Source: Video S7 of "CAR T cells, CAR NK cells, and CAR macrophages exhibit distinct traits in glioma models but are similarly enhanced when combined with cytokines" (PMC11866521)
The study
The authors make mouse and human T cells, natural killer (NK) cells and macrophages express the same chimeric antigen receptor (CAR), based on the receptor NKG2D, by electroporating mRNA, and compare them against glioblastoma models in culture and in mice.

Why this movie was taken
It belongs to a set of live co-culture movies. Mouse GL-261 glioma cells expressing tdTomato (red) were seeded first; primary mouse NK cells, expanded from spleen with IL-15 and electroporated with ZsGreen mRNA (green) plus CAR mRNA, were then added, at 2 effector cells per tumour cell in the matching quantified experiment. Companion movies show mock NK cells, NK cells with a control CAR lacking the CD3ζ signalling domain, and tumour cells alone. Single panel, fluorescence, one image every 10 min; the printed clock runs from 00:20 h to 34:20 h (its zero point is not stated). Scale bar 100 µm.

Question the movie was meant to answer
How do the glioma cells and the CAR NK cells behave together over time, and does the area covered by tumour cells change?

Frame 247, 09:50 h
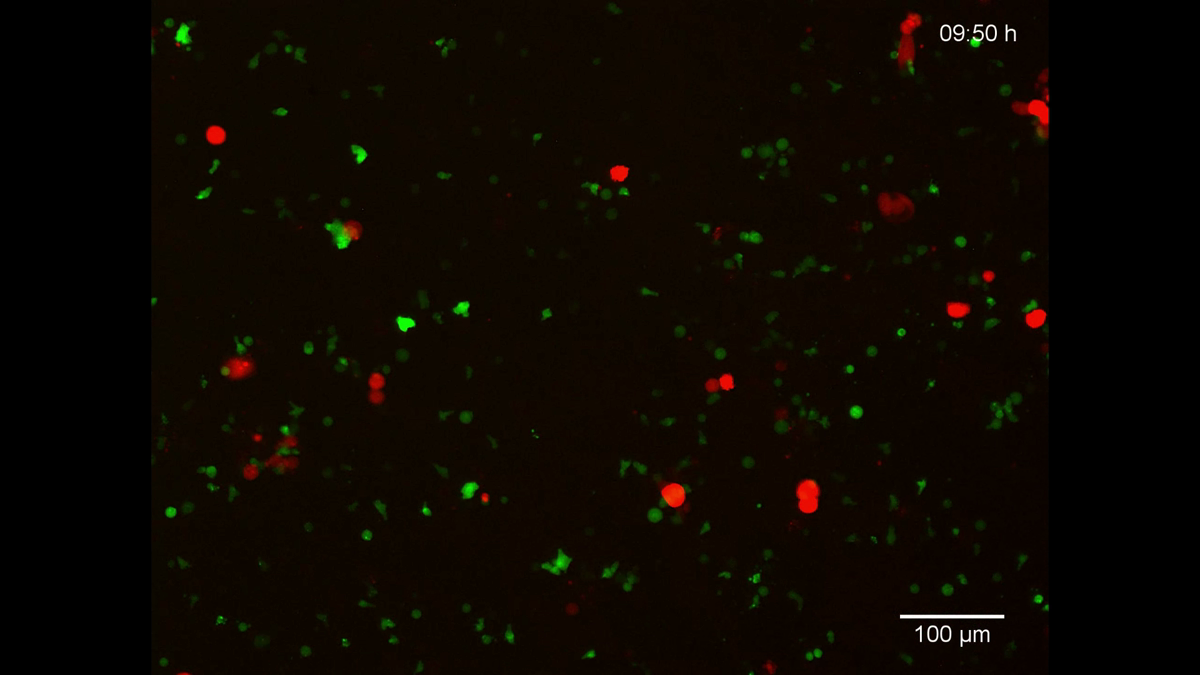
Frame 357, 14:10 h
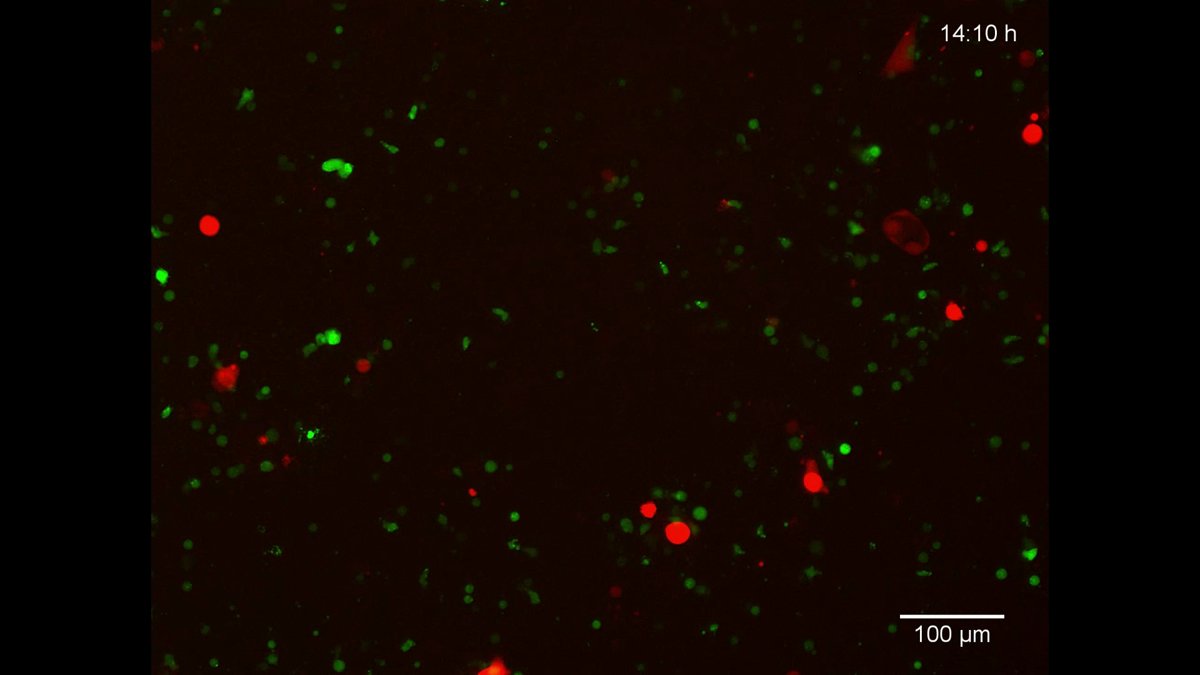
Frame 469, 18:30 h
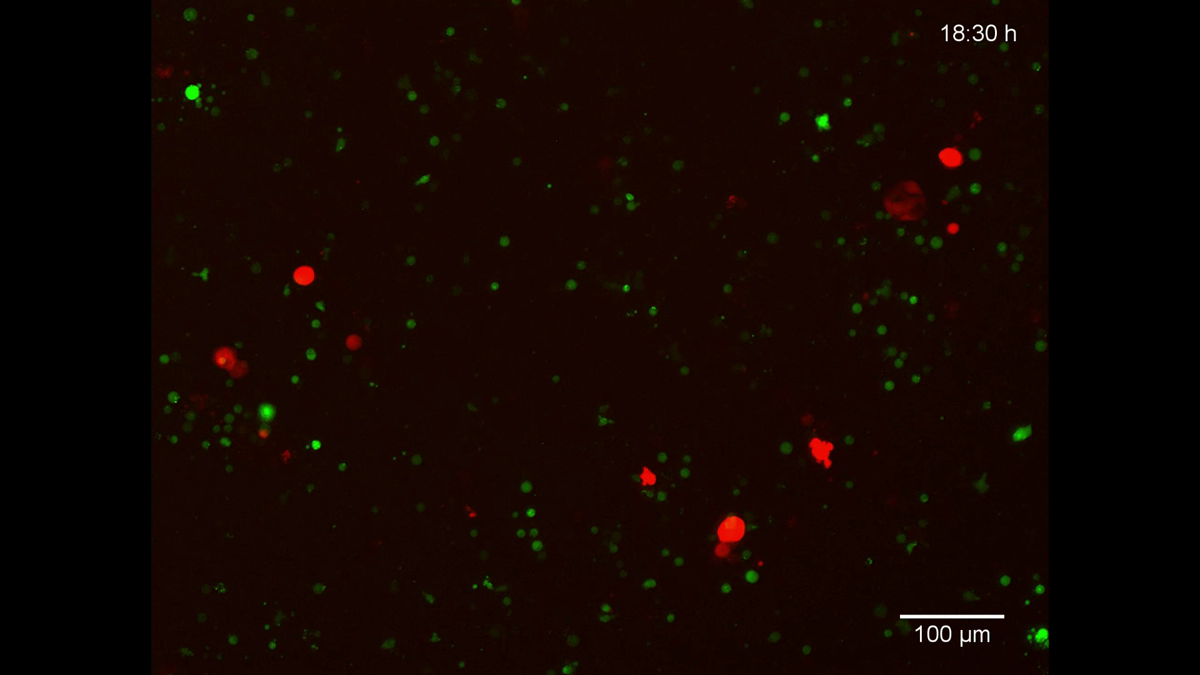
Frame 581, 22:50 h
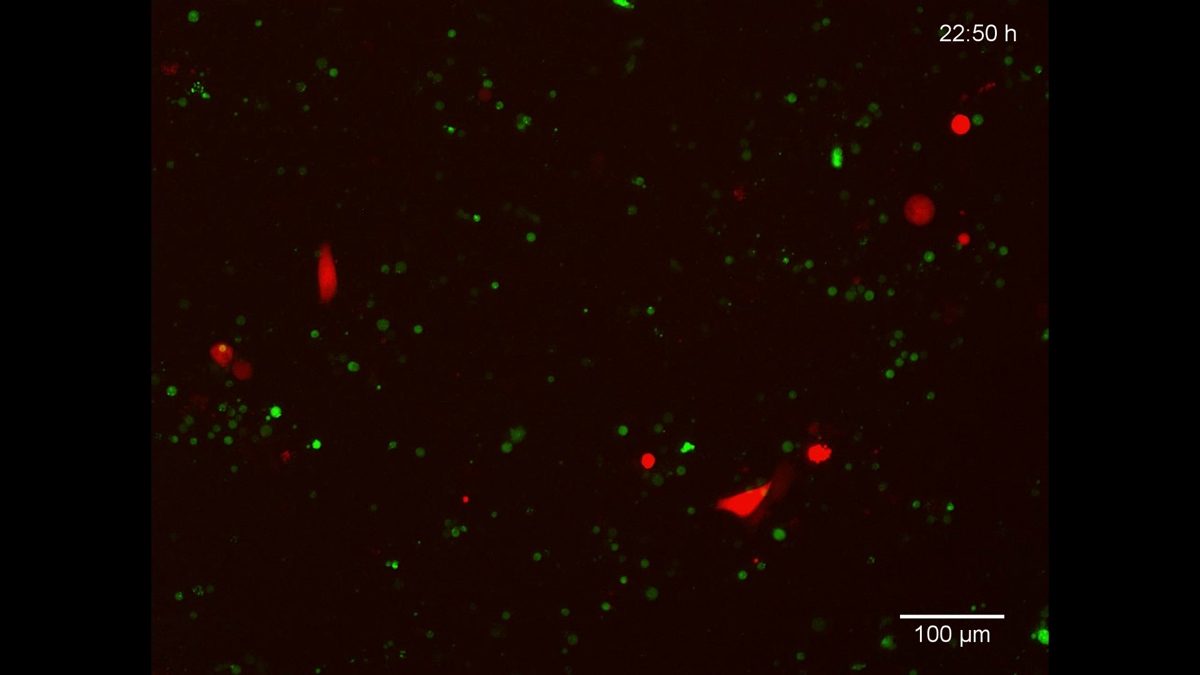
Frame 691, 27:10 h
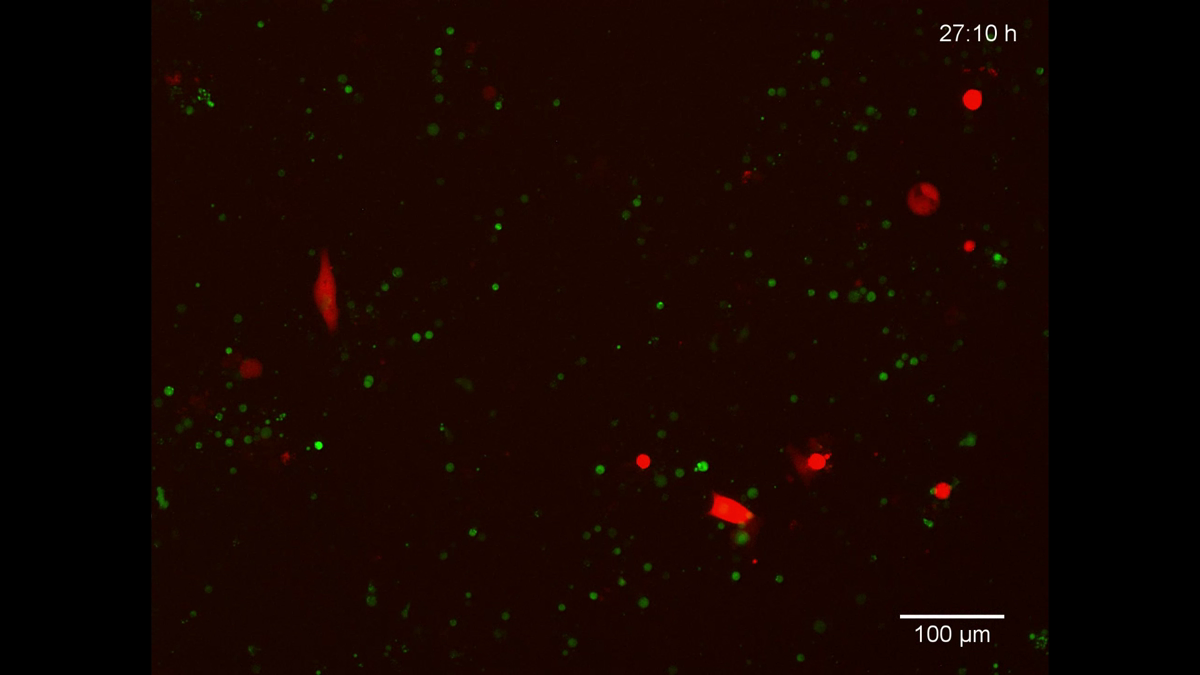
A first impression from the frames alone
A long-rounded, loosely held glioma body divides, then leaves only one spindle. Seen: a smooth sphere shifts along the left flank over many hours, splits into two clean spheres between 19:00 and 19:10 h, and both bleb until about 19:40 h. One flattens while the other stays round against it, and by 21:50 h one broad spindle is there. Established: dividing cells bleb around cytokinesis, and failed abscission gives binucleate cells. Inference: a body easily counted as a corpse was alive, and its daughters may have re-fused, giving a polyploid survivor. One daughter overlying the other is the main alternative.

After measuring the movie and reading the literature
Floating tumour cell divides, ends as one body
In a well where natural killer cells had killed nearly all the glioma cells, one round, loosely attached cell that could pass for dead divided, and its two halves came back together and looked like one spread body for about twelve hours, but the movie cannot show whether they had really become one cell, and the same look appears without killer cells.

What the movie cannot test comes first. It has one cytoplasmic red channel, clipped in rounded cells, and no nuclei, membranes or depth. Whether two daughters became one cell, and their DNA content, cannot be read from it.

What is seen concerns one cell. A red sphere, round since at least 09:50 (identity probable across a brief edge exit) and tracked from 13:10, splits between 19:00 and 19:10 into two near-equal bodies (209 and 182 px from 356 px), which bleb as cells do leaving mitosis. One daughter spreads at 20:00; the other stays round against or over it until 21:40, then flattens into the same outline. One spindle remains until 33:30 and at 33:40 contracts into one body. So this sphere was alive. A second rounded body also spread later, making two such cases; other rounded bodies stayed round to the end, so rounding is an unreliable sign of death here, not a wrong one.

That the halves share one cytoplasm is inferred. The final body has roughly 1.5 times the daughters' joint volume and three times that of either, so both are probably present, but this fits an overlapped pair equally well, and the measure is rough: the daughters sum to only 0.8 of their mother. One outline for nearly twelve hours and contraction as a unit favour one cell. Against it, of five readable control divisions that looked single, two resolved into two cells after about two and three hours. I give unfinished division about 50% and close overlap about 40%.

The controls also weigh against a link to killing. Of eight divisions followed in wells without NK cells, three looked single throughout (tumour alone t67 and t102, mock T t27), two separated and three were unreadable. The same look therefore occurs without NK cells. Whether NK cells change its frequency is untested: the detector found no divisions in the two other NK movies, and too few cells survive there.

The paper reports almost complete eradication by 8 h and its Figure 1 plots only confluence and lysis. The nearest known work I opened, PMC6702736 and PMC3741384, shows that unattached fibroblasts stall before abscission and a minority become binucleate on re-attaching. What is left as new is one unmarked instance in a glioma cell that outlasted an NK co-culture. Its use is as a caution about scoring death by rounding; a nuclear reporter would decide the rest.

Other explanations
1. Two complete sisters tightly overlapped or stacked, about 0.4. For: one lay against or over the other for 1.7 h; control pairs (tumour alone t93 at 226,442; mock T t7 at 615,306) looked single, then separated after about 2 and 3 h; final aspect 1.23-1.4 fits two overlapping spheres; the size data fit equally well. Against: one outline for 11.7 h, longer than either resolved control pair, and contraction as one body.
2. One sister lost or dead, one normal daughter left, about 0.05. Against: no departure or lysis seen at 10-min steps; final volume about 3x one daughter.
3. Fusion after full abscission, about 0.03; cannot be told from furrow regression here.
4. Not a division (chance pair, fragmentation), <0.02. Against: near-equal halves, later spreading and re-rounding.
5. Duplicate frames, focus or display artefact, <0.02 for the event; clipping does limit the size and intensity measures.

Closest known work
NEAREST: PMC6702736 (septin and Ras in cytokinetic abscission of detached cells; opened). Detached fibroblasts furrow but stall before abscission; after re-adhesion most divide, some become binucleate by furrow regression. Same: loose cell, furrow, re-attachment, one body. Differs: fibroblasts, nuclei stained, no immune cells.
PMC3741384 (opened): re-attachment after suspension gave about 19% binucleate cells against 9% without. It notes that in other lines the daughters re-appose closely, so midbody retention is hard to judge, which is also the limit here.
PMC8410835 (opened): tumour cells recover from sublethal CTL hits. Differs: CTL, no merging of daughters.
PMC13047055 (abstract only): daughter re-coalescence and polyploidy with over-long chromosomes. PMC5438690 (abstract only): binucleate cells in spheroids.
LEFT AS NEW: only one instance of the appearance in a GL-261 cell outlasting an NK co-culture; no new mechanism.

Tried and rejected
Total red as a content measure: rejected. Rounded stages are clipped, so the jump at 21:50 (74k to 90k) is partly unclipping; the spindle total also rises from about 97k to 124k between 32 h and 33:20 as it contracts, so it does not track amount.
Nuclei by averaging the spindle over hours: only small bright and dark spots.
Automatic division detection: main 3 hits, 0 in each NK control, 14 in tumour alone and 33 in mock T with the looser rule, many of the latter false in crowds; no failure rate quoted. Zero in NK controls is not evidence of absence.
Controls followed long, by eye: tumour alone t67 and t102 single, t93 (226,442) separated, t0 unreadable; mock T t27 single, t7 separated, t18 and t101 unreadable (crowding or one sister lost from view). 'Single' controls have no nuclear marker either.
Second main-movie survivor: round 08:20-18:20, spread by 19:00, round again by 33:00, sampled every 40 min, no division seen. Against a general rule: in the overview sheets other rounded bodies, including a sphere at upper right, are still round at the end.

